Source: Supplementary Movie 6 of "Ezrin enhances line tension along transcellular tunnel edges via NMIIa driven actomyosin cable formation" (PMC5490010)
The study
The authors treat human umbilical vein endothelial cells (HUVECs) with the bacterial toxin exoC3, which inhibits RhoA signalling, relaxes the actomyosin cytoskeleton and triggers transendothelial cell macroapertures (TEMs), tunnels passing right through a single spread cell. They ask what controls the size of these tunnels, using microscopy, laser ablation, protein depletion and a physical model.

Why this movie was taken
It is part of the tests of non-muscle myosin II (NMII). HUVECs were treated for 24 h with siRNA against NMII, then for 24 h with exoC3 at 100 μg/ml. Single panel, phase contrast, no fluorescent marker; no laser ablation is mentioned for this movie. No control cells are shown. The printed clock runs from 00:00 to 30:00 over 181 frames; its units are not labelled, but read as min:s this is about 10 s per frame. The caption instead says 1 frame every 2 s, so the interval is uncertain. Scale bar 10 µm.

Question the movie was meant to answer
In toxin-treated cells lacking NMII, do TEMs form, and how do their number, size and shape change over time?

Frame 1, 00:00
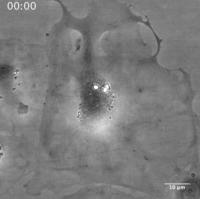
This umbilical vein endothelial cell is spread into a very thin sheet around a thick centre. The centre holds the dark nuclear region, ringed by granules and a few refractile vesicles or droplets. Phase contrast here reports mostly thickness. In a normal endothelial cell, RhoA drives actin bundling and NMII contractility, which hold the cell body up and keep its upper and lower membranes apart. ExoC3 inactivates RhoA. In other work the slackened cell then spreads and loses height until the two membranes meet and fuse, opening a tunnel that membrane tension widens, until tension relaxes and an actomyosin bundle builds up around the rim (PMC10959525). Depleting NMII asks whether myosin motor activity is needed to open, limit or close such tunnels.

The cell already looks relaxed and overspread, consistent with 24 h of toxin, though without a control I cannot separate the toxin's effect from that of NMII loss. Its upper margin is scalloped into concave arcs joined by thin dark strands, suggesting tension along a free edge. Two rounded, bright-bordered areas flank the thick process above the nucleus; they are candidate TEMs, the right one about 24 µm across and reaching the outer strand, but could be very thin lamella or bays in the margin. A third, much fainter rounded outline, about 23 µm across, lies in the lateral sheet and is probably just a thinner patch. Whether these areas widen or close should help decide.

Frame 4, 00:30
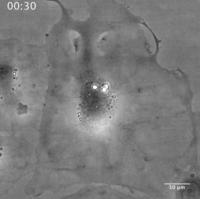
The cell seems to be re-covering its openings rather than widening them. Small dark folds shift and change shape within 10 s in both openings beside the thick process, and one appears by 00:30 inside the pale crescent nearest that process. Toward the outer strand, a ruffled border now sits closer to the rim, probably a micron or two further on. These look like lamellipodial edges or ruffles. In other work, TEMs close by actin-rich membrane waves growing from the rim, driven by Arp2/3-type branched actin polymerisation, which needs no NMII contraction; that is my guess here.

The right candidate noted earlier now reads better as one larger opening, mostly filled by a thin sheet, with pale crescents left at each side, though phase contrast alone cannot show that those gaps are perforated. The outer strand holds its bowed shape, suggesting that tension and rim resistance remain roughly balanced. No new tunnel has clearly opened.

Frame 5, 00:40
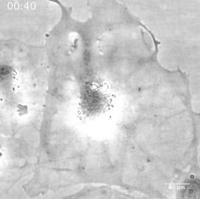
The cell appears to keep re-covering its openings. Beside the thick process, the dark fold in the left opening has changed shape and sits mainly in its upper part, while the right-hand crescent is now narrow and broken by small folds, as if the sheet has almost reached the process. Near the outer strand, the ruffle has become a smoother, thin border roughly parallel to the rim, leaving a lens-shaped gap. This fits a lamella advancing by actin polymerisation, though a fold in intact membrane could look similar.

The strand itself looks slightly less bowed, by perhaps a micron, so rim shortening or eased outward tension might also help narrow the gap. Further along the same margin, a small loop is no longer distinct, suggesting that it collapsed or was filled.

The brightening around the nucleus is an image-wide exposure change, not sudden thinning, and it limits comparison of the gaps. I see no clear new tunnel.

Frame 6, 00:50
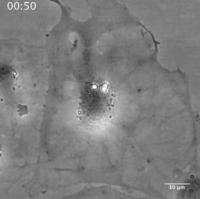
The cell appears to be finishing the cover of the gap beneath its outer strand. The smooth border that ran parallel to the rim at 00:40 is gone; in its place are small dark folds near the strand's upper end, and only a thin pale sliver remains along its inner side. The advancing sheet has probably met the rim and ruffled against it, as expected for a lamella pushed by actin polymerisation. The strand itself has hardly moved in this step, so sheet advance, rather than the rim shortening I suggested earlier, better explains the narrowing. The drop in image contrast may hide a residual slit.

The two openings beside the thick process lag behind: the left keeps its dark fold and pale upper pocket, and the narrow right-hand crescent persists. Closure therefore seems local to each edge, not a cell-wide contraction. The nucleus, granules and vesicles hold position, so the brightness change there is not a change in thickness. No new tunnel is evident.

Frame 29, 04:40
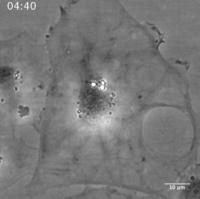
The cell has now opened a large new tunnel in its thin lateral sheet. That region was still covered at 04:10, although the faint rounded outline there since 00:00 suggests it was already thin. At 04:20 a faint ring appears inside this patch, already roughly 19 µm wide; by 04:40 it is a smooth, nearly circular opening about 21 µm across with a sharper rim. Most of its width therefore appeared within one or two frames, and the small starting hole is not resolved. Membrane tension probably pulled the edge back very quickly after the two membranes fused, helped by sheet that was thin beforehand. The round outline suggests fairly even tension against a resisting rim, and the darker upper border may be displaced cytoplasm or gathered actin. If NMII depletion worked, its contractility is not needed for opening.

Before this, the cell closed both openings beside the thick process: their bright borders are gone by about 01:50, leaving continuous sheet. The process then faded, probably as its cytoplasm spread into the repaired areas. The upper notch filled by 03:20–04:40, and ruffles pushed beyond the outer strand from about 02:30, consistent with actin-driven protrusion. The neighbouring cell shows a fainter rounded area along the shared border, possibly another tunnel.

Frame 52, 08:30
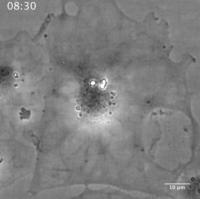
The large tunnel switches from opening to closing. It widens fast at first, from about 21 to 24 µm by 05:20, then only slightly, to about 24 by 25 µm by 06:00, as tension presumably relaxes against the rim's resistance. Its smooth edge then turns scalloped, with small folds by 06:40. By 08:30 a lamella with a dark, wavy front has advanced from the nuclear side across roughly a third of the opening. The outer boundary keeps most of its extent, so the cell is covering the hole with new sheet rather than drawing the rim closed like a purse-string. This is probably branched-actin protrusion, needing little NMII contractility. The dark upper border faded as the tunnel grew, which favours displaced cytoplasm over a stable actin cable.

A second, round opening, probably a TEM, appears near the upper margin between 07:10 and 07:20, already about 4 µm wide, and levels off at 5–6 µm within half a minute by the clock. It therefore opens while the large tunnel is already being re-covered. Nearby ruffles extend the cell beyond its outer strand, so opening, closure and spreading proceed together.

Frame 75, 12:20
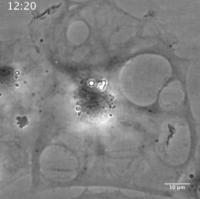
The cell opens a burst of new tunnels while its first one is still closing. Its lamella front reaches the middle of the old opening by about 10:20, and by 12:20 a dark central ruffle edges a remaining clear crescent about 7 µm wide beside the far rim. The outline has also narrowed, from about 17 to 13 µm, so either the rim moves in or the new sheet thickens behind the front, something I discounted earlier.

A tunnel appears in the lateral sheet at 10:40 and is about 10 µm wide by 10:50. Another, beside the lower margin, is faint at 10:50 and grows from about 11 to 15 µm by 12:00. A third, about 6 µm, opens nearer the nucleus at 11:00, at one edge of a pale rounded patch present since about 08:10, and spreads through that patch to about 19 µm by 11:40 and 20–21 µm by 12:20. Its lateral neighbour stays near 10 µm, separated by a thin, unbroken bridge. A fourth opens near the upper margin at 12:10 and reaches about 9 µm by 12:20, while the earlier small one there shrinks to a sliver. Cytoplasm darkens into arms between openings, presumably displaced from them. Tension restored by closure and continued spreading may trigger this clustering, with pre-thinned patches setting some of the sites; a neighbouring tunnel evidently does not relax the whole cell enough to prevent another.

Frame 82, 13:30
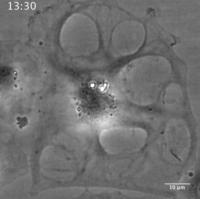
The cell keeps opening tunnels while its older ones switch to closure. The fourth tunnel widens quickly from about 9 to 13 µm by 12:40, then slows, reaching about 16 by 17 µm. A neighbour appears by 13:00 at about 11 µm and grows to 13–14 µm. Together they flank a darkening arm above the nucleus, much like the openings closed earlier; the original process was probably cytoplasm squeezed between tunnels.

Below the nucleus a pale round spot about 5 µm wide appears at 12:50, probably the first breach of a further tunnel. It is about 15 µm wide by 13:10 and 19 by 11 µm by 13:30, still widening. Its flattened outline suggests that surrounding thicker cytoplasm or fibres constrain it in one direction.

Meanwhile, folds advance from the nuclear side of the large tunnel from 12:50–13:00. The bridge broadens, narrowing the lateral neighbour to about 7 µm, and another front enters the lower-margin tunnel. In the first tunnel the ruffle breaks up and only one short dark fold remains inside a faint outline. Closure therefore seems timed locally, probably by actin protrusion at each rim, while cell tension still permits new openings.

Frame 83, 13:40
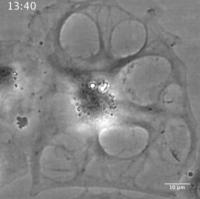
The cell is still widening its newest tunnel, below the nucleus, while it starts to re-cover older ones. That tunnel grows from about 18 by 10 to 19 by 12 µm, mostly by its edge retreating away from the nucleus into thin sheet. The nuclear side barely moves, probably because thicker cytoplasm resists there. As the outline rounds up, the one-directional constraint I suggested at 13:30 looks weaker: the flattened shape was at least partly a stage of unfinished opening.

The upper pair has almost stopped growing, with only the right one perhaps slightly wider. Small folds at the left one's nuclear edge may be the first sign of closure. In the large lateral tunnel, the folds along the nuclear side are more distinct, and a new short fold crosses the lower part of its small neighbour, consistent with actin-driven sheet advancing. Tunnels of different ages thus sit at different stages within one cell. No further tunnel clearly opens.

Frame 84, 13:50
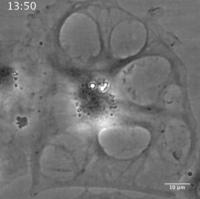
The cell is still widening the tunnel below its nucleus, but more slowly, from about 19 by 12 µm to perhaps 20.5 by 12.5 µm. Growth is now mostly sideways, chiefly at the flank away from the neighbouring cell, while the nuclear edge stays put. The opening therefore remains flattened, so I discounted a directional constraint too soon at 13:40: thicker perinuclear cytoplasm probably still limits it. Slowing is expected if opening relieves membrane tension while the rim keeps resisting. Thin strands running outward from its lower rim look sharper, perhaps stretched folds or remaining fibres.

The left upper tunnel widens slightly toward the arm it shares with its partner, even as folds persist along its nuclear edge. One tunnel may thus retract on one side while sheet begins to cover another. The large lateral tunnel's folds lengthen slightly without a clear advance, and the fold in its small neighbour shortens, so these resemble fluctuating ruffles more than steady fronts. No new tunnel is evident.

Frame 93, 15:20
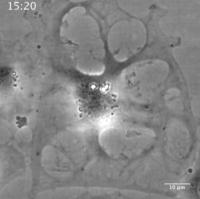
The cell enlarges its left upper tunnel at both ends instead of closing it. A faint rounded lobe buds from the nuclear edge between 14:00 and 14:10, where the small folds had been, and by 14:30 it is bright-edged and continuous with the tunnel; this end gains about 7 µm. From 14:10 the opposite, outer pole also pushes out, by about 2.5 µm, with its own bright cap by 14:30. The tunnel thus lengthens from about 18 to 28 µm. The waisted outline suggests a second breach that merged with the first, although local rim retraction could give the same shape and better explains the outer pole. The nuclear-edge folds I took for closure at 13:40 therefore did not lead to it. Folds now enter from the left flank, so one rim again retracts and re-covers in different places.

The tunnel below the nucleus widens to about 23 µm, then folds cross its upper side from 14:50–15:00 and its outline turns angular, marking a switch to closure roughly two minutes after opening. Its right upper partner stalls near 15–16 µm and gains small folds. The lower-margin tunnel's front advances, leaving a narrower crescent. If depletion worked, this switching needs little NMII, consistent with actin-driven protrusion.

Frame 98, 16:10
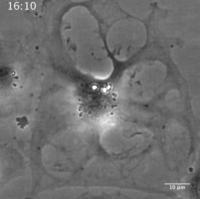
The cell keeps widening its left upper tunnel, mainly by pushing back the thick arm it shares with its partner. The lobe beside the nucleus retracts about 3.5 µm into the base of that arm, most of it by 15:50 and then slowing, while the whole tunnel lengthens from about 28 to 32 µm. The waist smooths out as expected if two merged openings share one tension-bearing rim. The arm narrows to a thin, dark strand without breaking, so its cytoplasm is probably squeezed aside and its remaining cytoskeleton still resists.

Folds persist on the tunnel's far flank but barely advance, so protrusion has not yet outpaced retraction.

Below the nucleus, closure progresses. The fold near the tunnel's upper side briefly forms a loop, then flattens into a line, while new folds roughen the opposite rim and the width falls to about 20 µm. The right upper tunnel holds near 15 µm with more folds at its nuclear end. The lateral tunnels fade, consistent with re-covering, although the final dimming exaggerates this. No new tunnel is clear.

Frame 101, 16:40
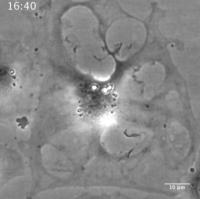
The cell is now closing its large lateral tunnel with a front of new sheet. The scattered folds on the nuclear side join by 16:30–16:40 into a scalloped edge, leaving a clear area about 11–12 µm wide beyond it. This supports the re-covering suggested at 16:10, and the far rim stays nearly in place, as expected for actin-driven protrusion rather than purse-string contraction.

The left upper tunnel's lobe still retracts toward the nucleus and into the arm, but by under 1 µm. Meanwhile a fold lengthens into an arc within it, so closure may be starting there. The shared arm is very thin but unbroken, and folds gather beside it in the right-hand partner.

Below the nucleus, folds on opposite rims sharpen and bend with little net narrowing. A bright zone between nucleus and tunnel intensifies; thinning or a steeper thickness step could explain it, but without a distinct rim I would not call it a new tunnel.

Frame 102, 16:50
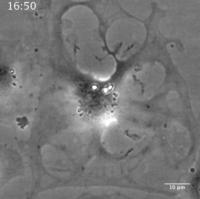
The cell is mostly reshaping the sheet edges inside its tunnels, with little change in tunnel size over this 10 s step. In the large lateral tunnel, the lower folds link into a more continuous line while the far rim stays put. The sheet is probably organising into one front, though it has hardly advanced.

In the right upper tunnel, a second fold lengthens beside the first near the nuclear end, which fits protrusion building there and closure perhaps beginning. In its left partner the arc I read at 16:40 as possible closure has shortened, so it was probably a transient ruffle. The lobe's rim has nearly stopped retracting and the thin shared arm remains intact, suggesting tension and resistance are close to balance.

Below the nucleus, the upper fold bends and the lower one straightens along the rim without clear narrowing. The bright zone above that tunnel shrinks slightly, weakening the case for progressive thinning. No new tunnel opens.

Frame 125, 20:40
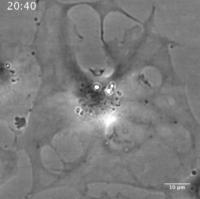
The cell is now closing most of its older tunnels while opening another in thin sheet below the nucleus. Beside the lower-margin tunnel, a new round opening appears between 18:50 and 19:00 at about 7 µm, reaches about 11–12 µm by 20:00 and nearly 13 µm by 20:40. It starts in a pale dome of sheet and spreads into part of the area that its neighbour's closing front had just re-covered, so freshly repaired sheet can be breached again. Only a thin curved bridge separates the two, so that bridge probably resists rupture as the earlier arms did.

The right upper tunnel moves in two directions. Its folds join into a wavy front between 19:20 and 20:00, and new sheet fills roughly the nuclear half, yet its outer rim retracts about 3 µm until only a thin strand separates it from the free margin. The base of the shared arm broadens, while its outer part is straightened into a thin strand. The left partner narrows by about 2 µm, and a ruffle at its nuclear end from about 19:40 probably marks the start of closure there. The large lateral tunnel's clear area shrinks to about 6–8 µm; ruffles crowd the one below the nucleus as its rim fades.

Fronts often start on the nuclear side, perhaps because thicker cytoplasm supplies actin and membrane. The bright perinuclear zone never became a tunnel.

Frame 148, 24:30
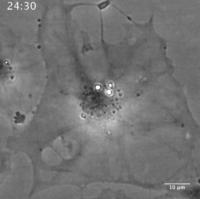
The cell has shifted toward closure: the sheet seals two tunnels and shrinks the rest, and no new one clearly opens. Below the nucleus, the ruffles in the old tunnel vanish by 21:20; the large lateral tunnel fills by about 22:40, leaving a small ring. In the left upper tunnel, the ruffle at the nuclear end becomes a front that advances roughly 9–10 µm outward, mostly by 23:10, while a second front pushes in from the far flank, confirming closure. Its right partner behaves differently: the nuclear edge hardly moves, and new sheet comes in from the flank away from the shared arm. Closure can thus start from a side that is not nearest the nucleus, again favouring local, actin-driven protrusion.

The outer frame of this pair is pulled thin. The broad junction where the shared arm meets the margin shrinks into a compact knot on thin threads by 23:40–23:50, probably as cytoplasm drains or is stretched, yet nothing breaks.

In the lower pair, folds enter the newer tunnel from about 22:00, and both openings shrink. The bright zone beneath the nucleus fades while the vesicles stay bright, suggesting that a steep thickness step smooths out as the nearby tunnel closes.

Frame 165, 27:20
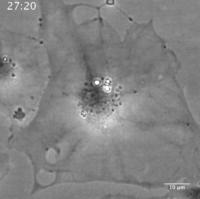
The cell goes on sealing its old tunnels but has not stopped opening new ones, so the shift to closure I described at 24:30 was only partial. In the left upper tunnel, the front advances about 9 µm outward, leaving a clear area roughly 10 by 7 µm. Its partner is filled mainly along the shared arm, where dark folds gather by 25:50–26:00 and sheet then spreads away from the arm, leaving a narrowing wedge whose tip still points toward the nucleus. The arm's threads persist, probably supporting the spreading sheet. In the lower pair, ruffled sheet fills one opening and shrinks the other to about 4–6 µm.

Two small tunnels form meanwhile. One near the lateral margin is faint at 25:00, peaks near 6 µm by 25:30, then folds in and is gone by 27:20. Another, near the lower corner, is absent at 25:10 but already about 7 µm wide at 25:20, and stays there. A bright oval spot 2–3 µm wide near the lateral margin, seen from about 24:40 to 26:00, could be a third, stalled breach or a vesicle. All are far smaller than the first tunnel, which reached 24 µm; lower membrane tension or stiffer surroundings might explain this. If depletion worked, rapid closure here needs little NMII.

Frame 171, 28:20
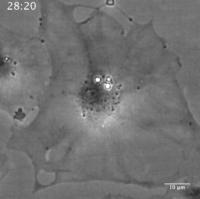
The cell keeps sealing its remaining old tunnels and opens no clear new one. In the left upper tunnel, new sheet closes in from the nuclear side and along the shared arm, leaving a tapered gap with a dark front that sharpens by 28:20, probably ruffled actin-rich membrane. The dark fold where the two fronts meet the arm slides outward along it from 27:20 to 28:00, and the thread behind it fades into sheet. The arm is therefore probably absorbed into the lamella from its nuclear end rather than snapping, while the knot at the outer margin stays in place. In the right partner, the front moves roughly 3 µm toward the outer thread and gains a small fold near its notch.

In the lower pair, sheet reduces the older opening to a sliver under 2 µm wide. Its neighbour near the lower corner stays about 7 µm, with a mostly smooth rim, flattened on the nuclear side, and no folds clearly advancing, so it has paused near maximum size, tension and rim resistance presumably balanced, while closure proceeds nearby. This again supports locally timed closure, with little need for NMII if depletion worked.

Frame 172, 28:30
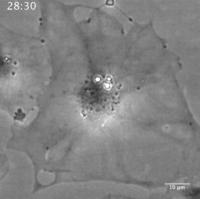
The cell may be starting a new tunnel in the lateral sheet between the nucleus and the free margin. A pale, rounded spot about 3 µm wide, with a small darker centre, appears there within this 10 s step, at the end of a slightly paler lens of sheet. This could be the first breach where the upper and lower membranes have met and fused. The dark centre and lack of a smooth rim also fit a vesicle or a local thin patch, so rapid widening would be the test.

In the left upper tunnel, the long dark front has shrunk to a compact fold at the nuclear edge, and the clear area looks slightly smaller and rounder. The ruffle has probably flattened into the new sheet as closure continues. A fold at the right partner's notch darkens. The lower-corner tunnel holds near 7 µm, with only a faint mark on its upper rim, still apparently balanced.

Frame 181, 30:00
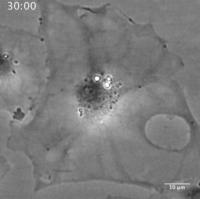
The cell opens another full-sized tunnel in its lateral sheet, so the pale spot at 28:30 was most likely the early breach rather than a vesicle. It hardly changes by 28:40, then becomes a smooth-rimmed opening about 9 µm wide by 29:00 and 14 µm by 29:20. Growth then slows, reaching about 18 by 14 µm at 30:00. This fits membrane tension pulling the edge back until relaxation and rim resistance catch up. A small fold on the upper rim at the end may be the first sign of closure. Its size weakens my 27:20 suggestion that tension had fallen across the cell.

Meanwhile the lower-corner tunnel leaves its pause: folds enter by 29:20 and sheet nearly fills it by 30:00, while the neighbouring sliver disappears. At the upper margin, sheet reaches the outer thread and ruffles there, leaving only a small remnant gap. If depletion worked, tunnels still open, stall and close repeatedly with little NMII, probably re-covered by actin protrusion.

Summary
This overspread endothelial cell repeatedly perforates and repairs its thin sheet. Where its upper and lower membranes meet and probably fuse, tension pulls the edge back quickly. Widening slows as tension falls and the rim resists; folded sheet then re-covers the hole, probably by branched-actin protrusion.

The cell closed two candidate openings beside a thick process by about 01:50. A lateral tunnel appeared at 04:20, already roughly 19 µm wide, reached about 24 µm by 06:00, and was closing by 08:30. A burst of openings followed from 10:40 to 13:10, giving six or seven outlines at different stages by 15:20. The left upper tunnel lengthened to about 32 µm by 16:10, probably after merging with a second breach and also by pushing out its outer pole. One more tunnel opened at 19:00, partly in re-covered sheet. Closure then gained and dominated by 24:30, although small tunnels formed at 25:00–25:20. A last lateral tunnel grew from a spot seen at 28:30 and measured about 18 by 14 µm at 30:00, when nearly all others were sealed.

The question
The movie answers this partly. TEM-like tunnels clearly form, widen and close in this cell (04:40, 08:30, 15:20, 30:00). Their number rises from none clear near 04:00 to about six by 15:20, then falls to one large opening plus small remnants. Most reach 10–24 µm within a minute or two by the clock; some stay near 5–7 µm, and one merged tunnel exceeds 30 µm in length. They usually start round and smooth, become scalloped during closure, and lengthen or flatten near neighbours or thick cytoplasm. If depletion worked, abundant NMII is dispensable for these steps. The study's toxin-only phase movie, at one frame per minute, also shows a tunnel beside the nuclei that widens over about three minutes and is filled within about nine. The first tunnel here takes a similar time by the printed clock, so that clock is more plausible than 2 s per frame. With one cell in each movie and no knockdown measurement, whether NMII changes tunnel number, size or shape remains open.

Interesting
First, tunnels recur at similar places. The 30:00 tunnel overlaps the site of the 08:30 one, itself marked by a faint rounded patch at 00:00; the 11:00 tunnel near the nucleus spread through a pale patch visible since about 08:10. In other work TEMs open preferentially at the periphery, where the cell is thinnest (PMC10959525), so repaired sheet may simply stay thin. I am fairly sure of the overlap, not the cause. Tracking sites across many cells against randomised positions, with height and adhesion imaging, would test this.

Second, closing fronts often start on the nuclear side (08:30, 20:40), but not always: the right upper tunnel was later filled from its far flank (24:30) and along the shared arm (27:20). Thicker cytoplasm may supply actin or membrane. My confidence is moderate. Imaging actin and Arp2/3, then inhibiting Arp2/3, would test whether protrusion drives closure and whether supply is polarised.

Third, thin arms between tunnels stretch without breaking (15:20, 20:40) and are later absorbed into new sheet. They may retain a load-bearing actin core despite toxin and siRNA. The survival is clear; the core is a guess, though the study's LifeAct movie of an NMII-siRNA cell shows a tunnel rim lined with actin. Actin and residual-NMII imaging, plus cutting an arm by laser to measure recoil, would test it.

